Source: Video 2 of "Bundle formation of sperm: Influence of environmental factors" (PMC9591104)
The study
The authors thaw cryopreserved bull semen and film the sperm in vitro, testing how medium viscosity (methyl cellulose), swim-up selection, time after thawing and a capacitating additive (bovine serum albumin) affect how often sperm join into bundles and how bundles swim.

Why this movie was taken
It is an example of a bundle of three sperm cells, alongside movies of bundles of two, four and five. Single panel, phase contrast, no fluorescent marker, 20x objective on an inverted microscope; other sperm are in the same field. The medium and time after thawing are not stated for this movie, and the bundle is not marked in the frames. The supplement gives 100 frames per second, played 5x slower than real time (20 frames per second); the methods give 200 frames per second for 2 s, so the real frame interval (10 or 5 ms) is uncertain. The file has 400 frames. No clock is printed. Scale bar 20 µm.

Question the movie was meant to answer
How do the cells of a three-sperm bundle sit relative to one another, how does each flagellum behave, and how does the bundle move?

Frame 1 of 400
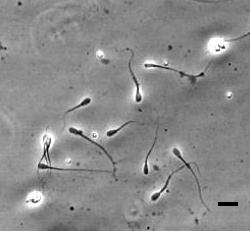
Bull sperm swim by bending a flagellum of about 50-60 µm behind a flat, paddle-shaped head. Dynein motors slide the axoneme's microtubule doublets, fuelled by ATP from glycolysis and from mitochondria in the midpiece, and the resulting bending wave pushes against fluid in which viscosity dominates and inertia hardly counts. Bundled sperm lie side by side with heads together, so each tail beats in its neighbours' flow and may also touch them. The movie tests how three such cells are arranged, whether their flagella beat in step, and how the group travels.

The likeliest bundle is the tight group at the left, where several narrow, bright-edged heads lie together and their tails trail the same way, crossing and splaying over the head of another sperm. The heads are probably seen edge-on, and the overlap prevents a firm count of three. If they swim head-first, they should move away from that underlying cell.

The other sperm are mostly separate and point in different directions, some with curved tails and others nearly straight. One has a lump at its neck, possibly a retained cytoplasmic droplet or adhering debris. A single frame cannot tell which cells are beating and which are immotile, a common outcome of freeze-thawing.

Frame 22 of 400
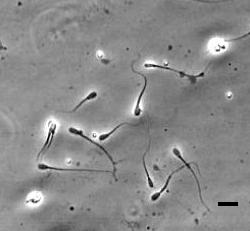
The bundle swims head-first as one unit, confirming that it is separate from the sperm beneath it, which stays put. Its heads remain together while advancing about 14 µm and veering slightly. At 10 or 5 ms per frame that is roughly 70 or 140 µm/s, about the same as the two fastest lone sperm, so bundling gives no obvious speed gain here.

The bundled flagella first alternate between crossing or splaying and drawing together, then run more nearly parallel and curve the same way. Their beats therefore do not hold a fixed alignment throughout. Flow between neighbouring tails, or contact, could be pulling them toward step, but this stretch is too short to show lasting synchrony. Only two tails are consistently clear, so the third cell remains unresolved.

Four lone sperm also bend their tails and advance, two of them more slowly. The underlying cell, the lump-necked cell and several others keep fixed shapes and positions, so they are immotile here, possibly from freeze-thaw damage.

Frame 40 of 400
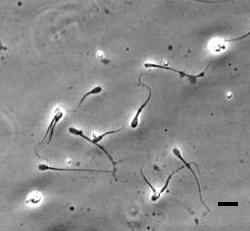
The bundle keeps swimming head-first without coming apart, covering another 14 µm or so (roughly 75 or 150 µm/s), slightly more than the fastest lone sperm (about 12 µm), too small a difference to count as a speed gain. Its heads look slightly staggered, with a pale, bright-rimmed one leading a darker one. One head now shows a broader face, so they may be rolling or tilting rather than staying edge-on.

The flagella repeatedly splay, then draw together into a shared curve, then splay again, the combined shape recurring about every six frames. Cells coupled by flow or contact but beating with slightly different phases or shapes would do this; lasting synchrony would not. When the tails separate, a third strand is hinted at, but not firmly.

The lone swimmers do not share one rate. The one curving in from the far side toward the lump-necked cell repeats its bend about every six frames (17 or 34 Hz), whereas the slower sperm ahead of the bundle needs about eight (12 or 24 Hz). Two other swimmers reach immotile cells, one at a head and one at the lump-necked cell's tail. Their own tails keep bending, so these overlaps could be passing or collision; neither shows bundling.

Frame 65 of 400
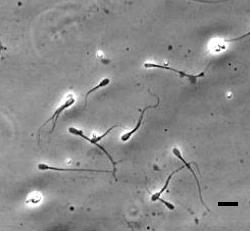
The bundle keeps its heads together and swims another 18 µm or so (roughly 75 or 145 µm/s) while turning about 15° toward the lone sperm ahead, which it is slowly gaining on. The lone swimmer that met an immotile head covers slightly more, about 20 µm, so there is still no clear speed advantage. The turn probably reflects unequal sideways thrust from the different tails, though a curved beat or a nearby surface could also steer it.

The flagella splay almost from the necks, later run close together near the heads but diverge farther back, and briefly share a curve before spreading again. Coupling therefore seems intermittent and varies along the tails; two remain clear, with a third only suggested.

The swimmer that met an immotile cell's head has passed straight across it without slowing, so that contact did not hold. The one at the lump-necked cell's tail keeps beating but advances at most about 3 µm, suggesting adhesion or obstruction: active beating alone does not ensure progress.

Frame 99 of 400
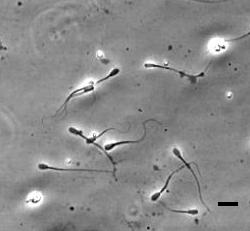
The bundle keeps swimming as one body, advancing about 23 µm (roughly 70 or 135 µm/s) and overtaking the slower sperm ahead, which covers only about 13 µm. Its leading heads now reach that cell's tail. The overlap could precede recruitment, because tail contact and shared flow can align swimmers, but the cells may simply be crossing at different depths. Another lone sperm, now clear of the immotile head it passed, covers about 24 µm, so bundling still brings no clear speed gain.

The flagella form an open loop, cross, spread widely, then meet again behind separated necks and share a bend before their ends fan out. The attachment is therefore probably nearer the heads, with the tails free to slip in phase. Three faint ends may be visible now, supporting but not proving a third cell. The heads finally swing off the line of travel, probably yawing with the beat.

The sperm at the lump-necked cell's tail still beats but shifts only 4-5 µm, so it remains hindered.

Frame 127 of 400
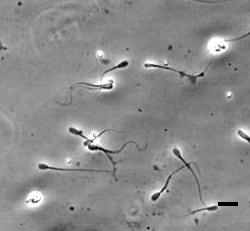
The bundle holds together and swims on about 18 µm (roughly 65 or 130 µm/s), similar to two lone swimmers, at about 17 and 20 µm, so there is still no speed gain. It turns roughly 30° away from the slower sperm it was overtaking. That sperm's tail swings right across the bundle's heads, its far end emerging on their other side at 108 and 118-120, and later crosses just behind the heads at 127. It nevertheless covers about 12 µm on its own course. Even a tail lying over the heads has therefore not produced recruitment, whether the cells touch or pass at slightly different depths.

The bundled flagella share one long bend, separate, form a loop, then run roughly parallel again, about every six frames. The overlapping sperm keeps its own slower beat of eight to nine frames, so flow from the bundle does not pull it into step. Three strands can briefly be traced from the neck region, and a smaller head edge sits beside a tight pair. A third cell is now more likely, attached side by side near the heads.

A lone swimmer crosses the lump-necked cell's tail and reaches the hindered sperm, which still beats. Their heads now nearly meet and both tails trail the same way, a possible start to pairing, though crowding at an obstacle would look the same.

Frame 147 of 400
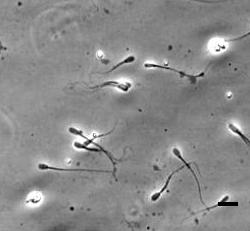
The bundle stays joined at the heads and swims on about 16 µm (roughly 80 or 160 µm/s). Two lone swimmers cover about 15 µm, so any advantage is within measurement uncertainty. It draws level with the slower sperm beside it, which covers about 8 µm. That cell's tail crosses the bundle's necks again at 128 and reaches close to them at 134, yet it keeps its own course and its own beat of eight to nine frames, so close passage has neither recruited nor entrained it.

The bundled flagella alternately open into a loop and close together about every six frames. The repeat points to flagella beating at similar rates, but each shape returns less faithfully than a lone sperm's does, so their phases are held only loosely. They end sharing a bend near the heads while the far ends fan out, and the heads swing sideways, probably yawing under unequal thrust.

The possible pairing at the lump-necked cell now looks wrong: the newcomer slides past, while the hindered sperm stays put, its tail still beating.

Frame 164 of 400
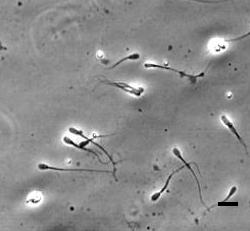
The bundle stays joined at the heads and swims about 14 µm (roughly 80 or 165 µm/s), pulling ahead of the slower sperm, which makes only 5-6 µm on a diverging course. That encounter therefore ended without recruitment. Three other swimmers cover about 11-12 µm, so the bundle is slightly ahead again, but one bundle and this precision cannot establish an advantage.

A raised bend recurs along the bundled flagella about every five to six frames, and the heads tilt on a similar cycle. This suggests that their combined beat yaws the whole group, though sampling remains sparse. Between these bends the tails part; they finally cross into small loops and fan out into about three tips, strengthening the case for a third cell.

The newcomer leaves the hindered sperm behind. That cell's head creeps 3-4 µm across the lump-necked cell's tail, so it is impeded rather than firmly stuck. A swimmer at the far edge sometimes shows a forked tail and may itself be a pair.

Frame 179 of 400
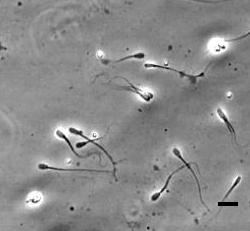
The bundle stays joined at the heads and swims another 10 µm or so (roughly 70 or 140 µm/s), within the range of the lone sperm, which cover about 5 to 11 µm. Its slight lead in the last interval was therefore not sustained.

The flagella part into two arms, draw close and straighten, then open into three strands that can each be followed back toward the heads. That is the best evidence so far for a third cell, although only two heads stand out. The tails finally cross, one arching well away from the others, so the shared head attachment does not lock their beats together. Viscous flow and contact probably couple them only partly.

The swimmer at the far edge repeatedly shows two tails that fork, cross and run parallel as it advances about 7-8 µm. It is probably a two-sperm bundle, though a double-tailed sperm is possible because two heads are not resolved. The hindered sperm still beats but creeps only about 3 µm.

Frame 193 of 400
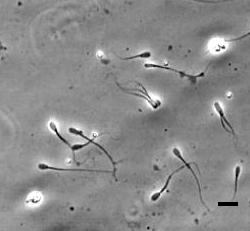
The bundle's flagella now repeat a cycle: they draw into a tight, nearly parallel set, open into three strands, then arch apart, and this sequence recurs about every seven frames. The slower lone sperm's tail repeats its bends on a similar schedule, so the cycle is probably the beat itself, about 14 or 29 Hz. The tails therefore look less like random slippers and more like oscillators keeping a fairly steady phase offset over these two cycles, too few to prove locking. Three strands separate near the heads more than once, further supporting three cells.

The heads stay joined and the bundle swims about 11 µm (roughly 75 or 150 µm/s). The former newcomer at the lump-necked cell covers about 8 µm and another lone sperm about 9, so any lead remains small.

The hindered sperm moves faster, about 4 µm, easing the obstruction. The probable pair's tails split behind the neck and rejoin, again resembling two flagella.

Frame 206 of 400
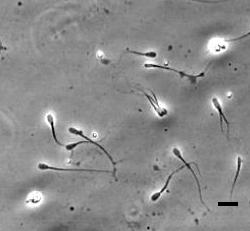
The bundle's tails again draw together, open into a loop, splay and close, and the same shapes come back about every six to seven frames, from 193 to 200 and from 197 to 203 and 209. Its beat therefore stays near 14-17 or 29-33 Hz, while the slower lone sperm's tail now needs about nine frames. A recurring sequence still favours flagella beating at similar rates, although the interval wanders by about a frame from one repeat to the next, so the phase offset is not rigid. Three strands again separate close to the heads at the end, supporting three cells joined at the front and free behind.

The heads stay together and the bundle swims about 10 µm (roughly 80 or 155 µm/s). A lone sperm beyond the probable pair covers about 9 µm, so there is still no clear speed gain.

The hindered sperm advances about 6 µm, its head now clear of the lump-necked cell's tail while its own tail still crosses it. Its release favours temporary obstruction or weak adhesion. The probable pair's tails again fork and rejoin as it moves about 5 µm.

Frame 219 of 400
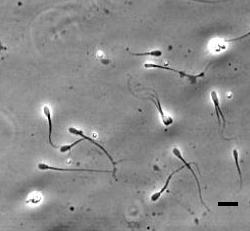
The bundle's three flagella stay coupled without beating as one. They run nearly parallel at 208 and again at about 214, and enclose a narrow loop at 210 and 216, a cycle of about six frames, then share a strong arch before gathering near the heads while their far ends trail apart. Repeated separation near the heads strengthens the three-cell reading. The heads remain clustered, carrying the group about 10 µm (roughly 80 or 155 µm/s).

The probable pair's tails fork, run together, then bow apart and rejoin, repeating about every six frames. The former newcomer's tail has a similar period, whereas the slower lone sperm repeats nearer nine. Cells in this field therefore beat at different, individually steady rates, and the bundle lies among the faster ones.

The slower sperm makes only about 5 µm, consistent with its slower beat, and the former newcomer 8-9 µm. The bundle's small lead is within measurement uncertainty. The formerly hindered sperm advances about 6 µm, continuing its release.

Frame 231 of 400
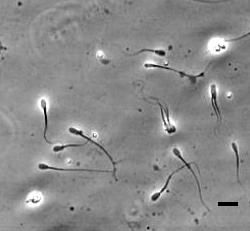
The bundle's three flagella keep beating out of step while their heads stay clustered. They close into a narrow set behind the necks, spread into an open lattice of about three strands, arch and cross, then bend together to one side with their ends trailing. The arrangement repeats only poorly here: the shape at 219 returns weakly after about seven frames and that at 225 does not return at all. Its combined shape therefore probably reflects shifting phases or slightly unequal rates under partial coupling. In other bull sperm bundles, too, movement spreads over a wider range of frequencies than in lone cells (PMC13031697). The group advances about 9 µm (roughly 75 or 150 µm/s) and its axis swings, consistent with yaw from changing thrust.

The probable pair's two tails repeat the same fork-and-bow sequence every six frames, more regularly than the bundle, and the former newcomer shows a similar period. The pair advances about 7 µm.

The formerly hindered sperm now covers about 7 µm, close to the former newcomer's 8 µm and the bundle's 9, so its release looks nearly complete and its motor was intact. The slower sperm makes only about 4 µm.

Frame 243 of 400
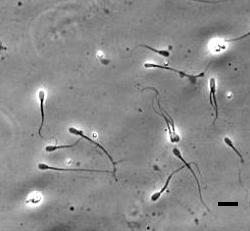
The bundle's three flagella now repeat a shared cycle closely: two arms at 231 and 238, a wider opening at 233 and 240, then a narrow S-shaped set with about three strands at 235 and 242. Returning to the same relative arrangement every seven frames, unlike the poor repeats just before, suggests that coupling by flow or contact can hold their phase offset steady for a while and then let it drift. That is about 14 or 29 Hz, though one and a half cycles cannot prove locking.

The heads stay nearly level with one another, showing two lobes, and carry the group about 10 µm (roughly 80 or 160 µm/s). The former newcomer covers about 9 µm, so there is still no clear gain. The bundle is now closing on an immotile sperm's head, with no contact yet visible.

The probable pair keeps its six-frame cycle but advances only about 7 µm, so faster beating alone does not set speed.

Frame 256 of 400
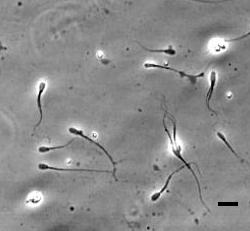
The bundle reaches the immotile sperm's head and runs onto it at full pace, advancing about 11 µm (roughly 80 or 165 µm/s) with no sign of braking. The immotile cell keeps its position and tail shape, so the bundle is more likely gliding over or under it than pushing it. Brief contact or adhesion remains possible, because the overlapping heads cannot be separated.

The bundled heads stay together until they are obscured, while the tails pass through three strands bending to one side, a tight set, then a loop that closes behind the necks. Similar shapes recur about six to seven frames apart. The probable pair's tails part, cross and rejoin about every six frames, suggesting similar beat rates in separate groups rather than synchrony between them.

The pair and the formerly hindered sperm each advance about 7 µm. The former newcomer covers about 10 µm, almost matching the bundle, so no advantage shows here.

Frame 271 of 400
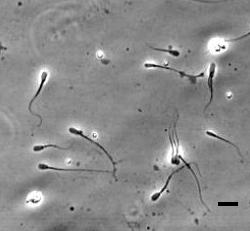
The bundle passes the immotile sperm's head without breaking up or slowing. Its heads emerge beside the immotile neck as a compact, dark cluster with at least two lobes, while that cell's tail keeps its place and shape. This supports the earlier reading that the bundle glides past rather than pushing it. The bundle advances about 12 µm (roughly 80 or 160 µm/s), the same pace as before the encounter, so contact, if there was any, added little drag. Its body tilts as it emerges, which yaw or slight contact could explain. Lone swimmers cover about 5 to 12 µm, the fastest matching the bundle.

The bundled flagella share a sideways arch at 259 and 266, then run straighter and nearly parallel, repeating about every six to seven frames. Three strands now run separately from the heads, clear evidence for three cells.

The probable pair's tails keep parting about every six frames as it moves about 8 µm.

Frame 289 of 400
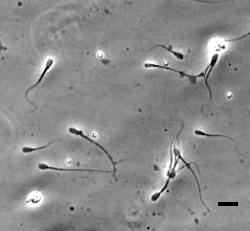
The bundle clears the immotile sperm without disruption: that cell's head reappears in its former place as the bundled tails sweep over it, showing that it was neither carried off nor recruited. The bundle advances about 15 µm (roughly 85 or 165 µm/s). The fastest lone sperm also covers about 15 µm, so there is still no speed gain.

The bundle now veers gently along a second immotile cell's tail toward its head; contact could guide it, but this may be its own curved path. Its heads stay side by side, showing two lobes. The three flagella run parallel, cross, meet behind a loop, bend together, then part, with only weak repetition; the immotile head lying among them may hide part of the cycle.

The probable pair's tails part near the neck at 277, 283 and 289 and close between, keeping its six-frame cycle. It advances about 8 µm.

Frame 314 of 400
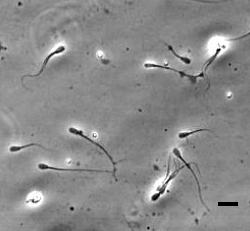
The bundle now swims along the second immotile sperm's tail and midpiece toward its head, keeping its own heads clustered and covering about 19 µm (roughly 75 or 150 µm/s). Such close tracking makes contact or flow guidance by the filament more plausible, although the bundle was already turning this way. The immotile cell keeps its place and shape, so nothing suggests it is being dragged along or recruited. Two lone sperm cover about 20 and 17 µm, again leaving no clear speed gain.

The bundle's flagella run side by side at 293, separate into three strands at 306, bend together at 310, then fan out at 314. This fits front-end attachment with partial coupling. A repeat of about six frames persists only weakly, and the immotile tail among the strands complicates counts.

The probable pair reaches the bright round body, where its head disappears into the glare. Its tails still beat, sweeping across the knob at the end of a clump on an immotile tail, so it remains active; adhesion cannot be distinguished from passing over or under.

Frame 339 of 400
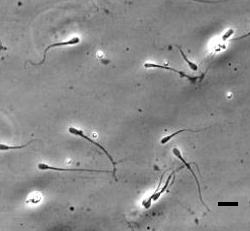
The bundle reaches the second immotile sperm's head and appears to pass it. At first one dark head leads; the overlap then hides the boundaries, and a two-lobed cluster emerges ahead while a head remains near the first position. That rear head is probably the immotile cell, left behind with its distal tail still fixed, so again nothing suggests recruitment. The apparent pause during overlap is therefore ambiguous: followed from behind that head, the bundle covers about 18-20 µm (roughly 75-80 or 145-160 µm/s), against about 18 µm for the fastest lone sperm, no clear gain.

The bundled tails close around loops and separate again, with a weak repeat near six frames, while the lone sperm alongside beats about every eight to nine. The two therefore beat independently despite swimming close together.

The probable pair's front emerges beyond the bright body as a striped block, possibly two edge-on heads, so it was not trapped. As its tails sweep past the clump on the immotile tail, the clump's dark end knob swings round, so these tails probably touch it or push it through the fluid.

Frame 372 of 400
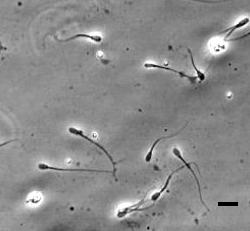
The bundle leaves the second immotile sperm behind intact. That cell's head and tail stay put and are now fully exposed, confirming it was neither dragged nor recruited. The bundle advances steadily about 28 µm (roughly 85 or 170 µm/s) and curves gently away from the line of the immotile filament. Any guidance by that filament was therefore weak or temporary, though a naturally curved path would look the same. Two lone sperm cover about 23-24 µm, so the bundle's lead stays modest.

The bundled flagella straddle the immotile head, converge behind it, open into a loop at 367, then cross as about three strands at 372, while the bundle's own heads stay clustered. The tails thus remain free to shift relative to one another despite the shared front.

The probable pair emerges from the bright body, advancing about 19 µm, with two tails diverging just behind the head region, strengthening the two-sperm reading. The slower sperm swims about 12 µm and pushes its head onto the knob of the clump; by about 370 its head and the knob form one larger dark body, so the knob may be sticking to it.

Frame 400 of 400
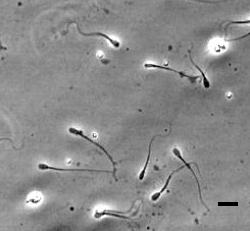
The bundle is still swimming as one unit when the movie ends, its heads clustered and its three flagella only partly coupled. It covers about 23 µm (roughly 80 or 160 µm/s) and turns further from the immotile cell it passed, so that cell's filament no longer guides it. Two lone swimmers cover about 19 µm, leaving a modest lead that one bundle cannot establish as an advantage.

The bundled tails now repeat more closely, with nearly the same shape at 377 and 383 and at 381 and 387, a six-frame beat. They fork at 391, then fan out. At 400 they remain apart near the heads while at least two distal segments bend sharply the same way, almost in step. Flow or contact can therefore align parts of neighbouring tails briefly. Across the movie, the cells sit side by side, attached near the heads, and lasting synchrony is not shown.

The slower sperm keeps beating and moves about 8-9 µm past the clump, so the clump did not hold it. Its head stays larger and darker than before and the knob is gone from the clump, so it probably carries the knob away. The probable pair leaves the field, its two tails diverging again at 386 and 391.

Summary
Each sperm's dynein motors bend its flagellum against viscosity-dominated fluid, and here a bundle apparently of three cells adds such beats behind one shared front. Over about 2 or 4 s (5 or 10 ms per frame), the bundle stays intact and swims head-first along roughly 300 µm of curved path, averaging about 150 or 75 µm/s. The two fastest lone sperm cover about 265-275 µm in the same time, so the bundle leads by some 10%, which one bundle cannot establish as an advantage.

The bundle overtakes a slower sperm (frames 99-164, about 0.5-0.8 or 1.0-1.6 s). That sperm's tail lies across the bundle's heads, yet it is neither recruited nor pulled from its own eight- to nine-frame beat. The bundle then crosses two immotile sperm, near frames 256-289 (1.3-1.4 or 2.6-2.9 s) and 314-372 (1.6-1.9 or 3.1-3.7 s), without slowing clearly at the first and without displacing or collecting either. Its flagella converge, loop, separate and share bends about every six to seven frames (14-17 or 29-33 Hz). Lone cells keep steady beats of about six to nine frames; the bundle's shapes return less faithfully, consistent with partial coupling by flow or contact. The heads were still together at frame 400.

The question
The movie answers this partly. The cells lie side by side, pointing the same way and joined near their heads, with tails free behind. Three separate strands, clearest at frame 271 and also visible at 206, support three cells, although three heads are never cleanly resolved. The flagella all appear active. They run together or share bends (127, and distally at 400) but separate at 206 and cross at other times. Their combined shape repeats closely at 231-242 and 377-387 and poorly near 225, so phase seems held for a cycle or two and then drifts; lasting synchrony is not shown. Other bull sperm bundles also show broader frequency ranges than lone cells (PMC13031697). The bundle moves as one yawing, turning body through frames 1-400. The attachment itself, each tail's phase and a true speed benefit remain unresolved.

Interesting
1. The bundle turns persistently one way, through roughly 260°. One fast lone sperm turns about 280° in the same sense, and the slower sperm and probable pair also curve that way, but another lone swimmer turns more than 320° in the opposite sense. In bull sperm, asymmetric beating without rolling gives circular paths (PMC8387022), and in mouse sperm the side of the head that faces up sets the sense (PMC4354980). The bundle may therefore be a group that does not roll. I am confident of the turning, unsure of its cause. Recording head rolling at several heights above the glass would test it.

2. A second swimmer probably contains two sperm: its tails fork at 206, and it keeps moving past the bright body by 372. Its tails repeat about every six frames, more regularly than the bundle's. A double-tailed cell remains possible, so confidence is moderate. DNA and acrosome staining with high-resolution imaging would count heads.

3. One sperm beats while hindered across an immotile tail (about 40-193), then regains speed by 231. Weak adhesion or obstruction could temporarily trap sperm with working motors. The release is clear, its mechanism uncertain. Later the probable pair's tails swing the knob of a clump on another immotile tail (318-344), and the slower sperm then probably carries that knob off on its head (360-400), so swimmers can touch and move loose material here. Optical tweezers could measure binding, and depth-resolved imaging could establish contact.

